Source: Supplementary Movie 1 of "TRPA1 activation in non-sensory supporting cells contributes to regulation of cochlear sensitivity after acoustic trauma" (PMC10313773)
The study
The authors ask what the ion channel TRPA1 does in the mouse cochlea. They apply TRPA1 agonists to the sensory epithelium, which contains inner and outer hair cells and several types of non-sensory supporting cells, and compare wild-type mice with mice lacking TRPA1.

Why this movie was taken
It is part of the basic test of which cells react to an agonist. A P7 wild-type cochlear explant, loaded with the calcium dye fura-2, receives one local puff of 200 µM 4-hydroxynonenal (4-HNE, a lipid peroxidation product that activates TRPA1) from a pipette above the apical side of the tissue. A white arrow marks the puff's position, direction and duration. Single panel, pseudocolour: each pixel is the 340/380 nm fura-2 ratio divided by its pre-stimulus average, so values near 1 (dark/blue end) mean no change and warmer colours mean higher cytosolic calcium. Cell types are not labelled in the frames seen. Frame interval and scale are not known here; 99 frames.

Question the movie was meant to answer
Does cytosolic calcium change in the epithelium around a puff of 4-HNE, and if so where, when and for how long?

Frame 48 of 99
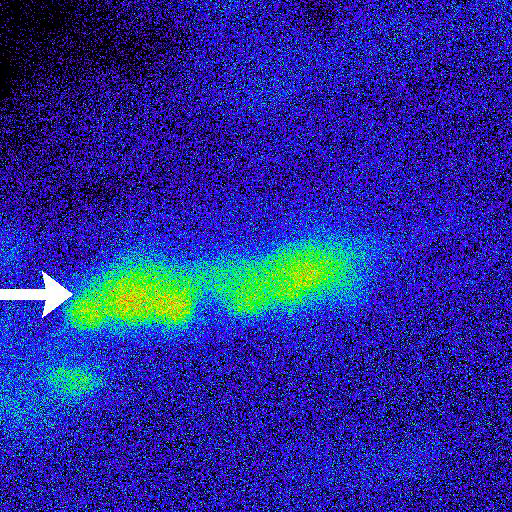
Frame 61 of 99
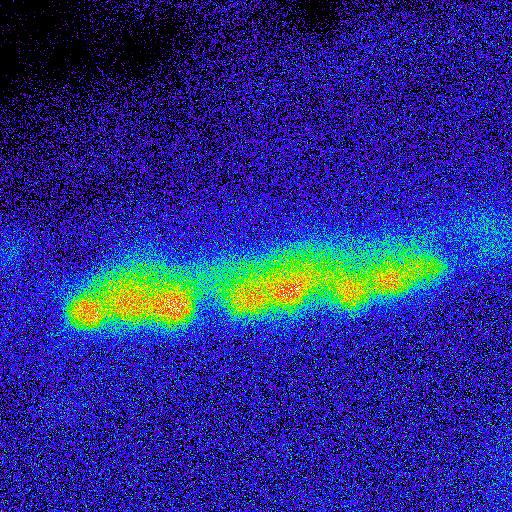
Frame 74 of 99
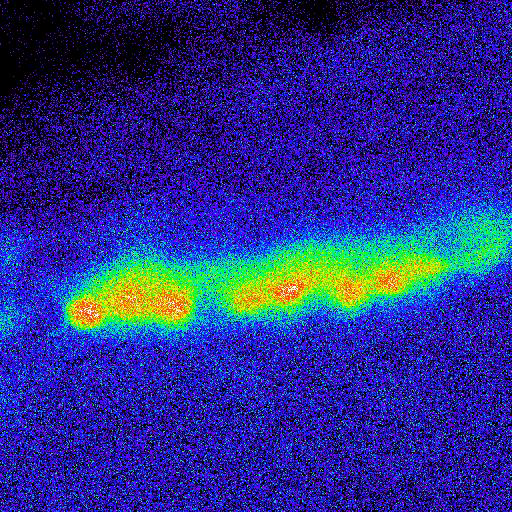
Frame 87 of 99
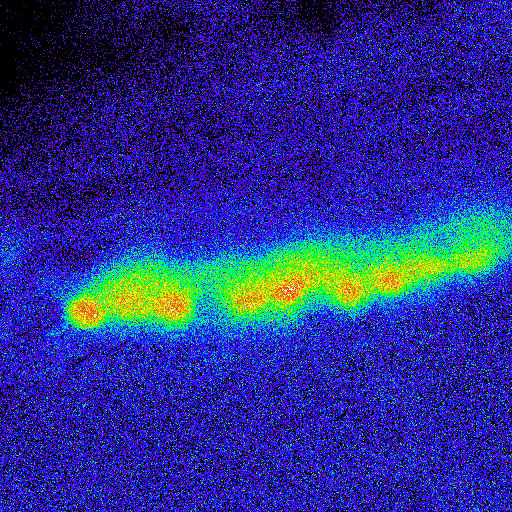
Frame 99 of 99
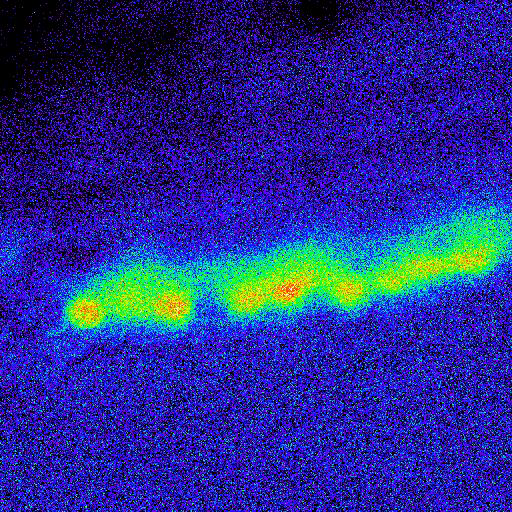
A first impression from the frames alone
The gap can raise and lower its calcium but does not hold it. Seen: the gap is underfilled at frames 48-74, becomes more filled around frame 79 when a flanking transient swells beside it, and is again clearly separated on its outer side by frames 85-90. Its width is about one spacing between neighbouring foci, so it could be a single missing member of a regular row. Inference: if the rise belongs to the gap cell, it is not dead or dye-free; it receives a transient signal but lacks the sustained entry of its neighbours. That would fit low TRPA1, fast extrusion or a different cell type. Blur from the flanking transient could mimic the rise.

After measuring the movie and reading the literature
A silent Hensen's cell fires one brief signal
The dark gap in a row of mouse cochlear supporting cells, whose neighbours hold high calcium after 4-HNE, is very probably a dye-loaded cell that later fires one brief calcium pulse of its own; what triggers it was not tested.

What cannot be tested comes first. The movie has no ATP blocker, no knockout comparison for this event and no cell labels, so the cause of the pulse is open. What can be tested is whether the gap itself moves, and it does.

After 4-HNE, 7 of 9 measured positions along the Hensen's-cell row hold raised calcium. Two do not: the gap and a cell at the left end. Each of these two fires one brief pulse; none of the seven plateau cells shows one, although bright cells could hide a small one. The gap rises from about 1.27 at frame 75 to 1.90 at frame 78 and is back to 1.29 by frame 90. The change is a compact spot centred in the gap. Flank cells fire separately, the conspicuous one only at frame 84. The first reader's worry was glare from that flank. Subtracting neighbours, inner tissue and flanks leaves 0.57-0.72 in all eight variants, while five placebo points between other cells show nothing.

The gap is very probably a cell. The paper's un-normalised ratio images show a round low-ratio spot there at 45, 73 and 100 s, resembling before the puff the spots that later respond. The printed panels miss the pulse.

The best reading is ordinary. In the paper's Fig 3b no baseline group exceeds about 40% strong responders to 4-HNE, brief ATP responses are shown in Hensen's and Claudius' cells, and spontaneous Hensen's-cell activity is published. Brief pulses in this movie fall by 1.9-3.0% per frame, plateau cells by 0.16-0.64%; the paper gives 2.58 and 0.53% per second for ATP and 4-HNE. My frame time and colour scale are assumed, so this is weak support.

Several results cut the other way. Supplementary Fig 2d shows brief spikes with a low dose of another TRPA1 agonist, so a weak TRPA1 response could also be brief. The second focus and nearby inner tissue dim slightly during the pulse, so the surround is not wholly quiet. The bright-field cell at the gap looks paler than its neighbours, so it may be another type. Movie 2 shows no such event.

So the observation is confirmed, and the interpretation partly supported: the gap signals and lacks the plateau. Low TRPA1, fast extrusion and cell type cannot be separated. What is left as new is a small pairing in two cells of one explant: brief signalling in row cells that did not join their neighbours' plateau. ATP, then 4-HNE, then labelling of the same cells would test it.

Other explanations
1. Brief, weak TRPA1 response. For: Supp Fig 2d, brief spikes at 50 µM pBQN, none in Trpa1-/- at 5 or 200 µM (no knockout trace at 50 µM). Against: different agonist; spikes appear during the puff there, while the gap pulse comes about 18 frames after the arrow disappears; similar pulses occur in outer cells; the paper says fast decline was never seen after 4-HNE. 15%.
2. An overlying or deeper cell (Claudius' or Deiters') at the gap's position. For: wide-field imaging, and the blob is about 10 px (2 µm) lateral to the line of foci. Against: coincidence with the round low-ratio spot of Supp Fig 1a. 13%.
3. Blur from the flank. Against: 0.57-0.58 remains even with flank traces subtracted; the blob peaks inside the gap. 3%.
4. Normalisation (high R0) makes the gap. Against: the raw ratio is low there at rest and during the response. 2%.
5. Focus, drift or display artefact. For: second focus and inner tissue dim slightly at the same time. Against: immediate neighbours and background steady, raw RGB shows it. 2%.
Not exclusive of the main reading and not separable here: low TRPA1, fast extrusion, a different cell type, or ordinary response failure.

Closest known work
Nearest: PMC10313773 (source, opened). Same: non-responding Hensen's cells (Fig 3b), brief ATP and long 4-HNE responses in the same cells (Supp Fig 3d,e), brief spikes with low pBQN (Supp Fig 2d). Differs: none shows a cell without a plateau pulsing beside plateau neighbours.
PMC8455828 (passages opened): spontaneous, uncoordinated Hensen's-cell activity in a P4 mouse. Same: brief solitary pulses. Differs: no TRPA1 agonist.
PMC3408374 (review, passages opened): ATP-dependent oscillations and waves in the lesser epithelial ridge.
PMC6484507 (passages opened): LER waves thought not to occur spontaneously; spontaneous currents in Deiters' cells. This is mild evidence against a spontaneous wave, not against single-cell pulses.
PMC6312409 (passages opened): ATP and UTP raise calcium in adult Hensen's cells.
Left as new: only the side-by-side pairing, in 2 cells of one explant.

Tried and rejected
Subtraction of neighbours, inner tissue and flanks in 8 variants did not abolish the pulse; 5 placebo points were negative. Gaussian fits to two weak flank events, (155,332) and (180,336), failed and were not used. A single sweeping wave is not supported by the order of events at f78, f80 and f84, though a local cluster is possible. Of 44 detected peaks some lie on the image edge or arrow, so no rate is claimed. The fall-rate match to ATP is kept only as weak support, since colour scale and frame time are assumed. Earlier wording that all neighbours stayed flat was withdrawn: the second focus and inner tissue dimmed. Movie 2 gave no matching pulse.

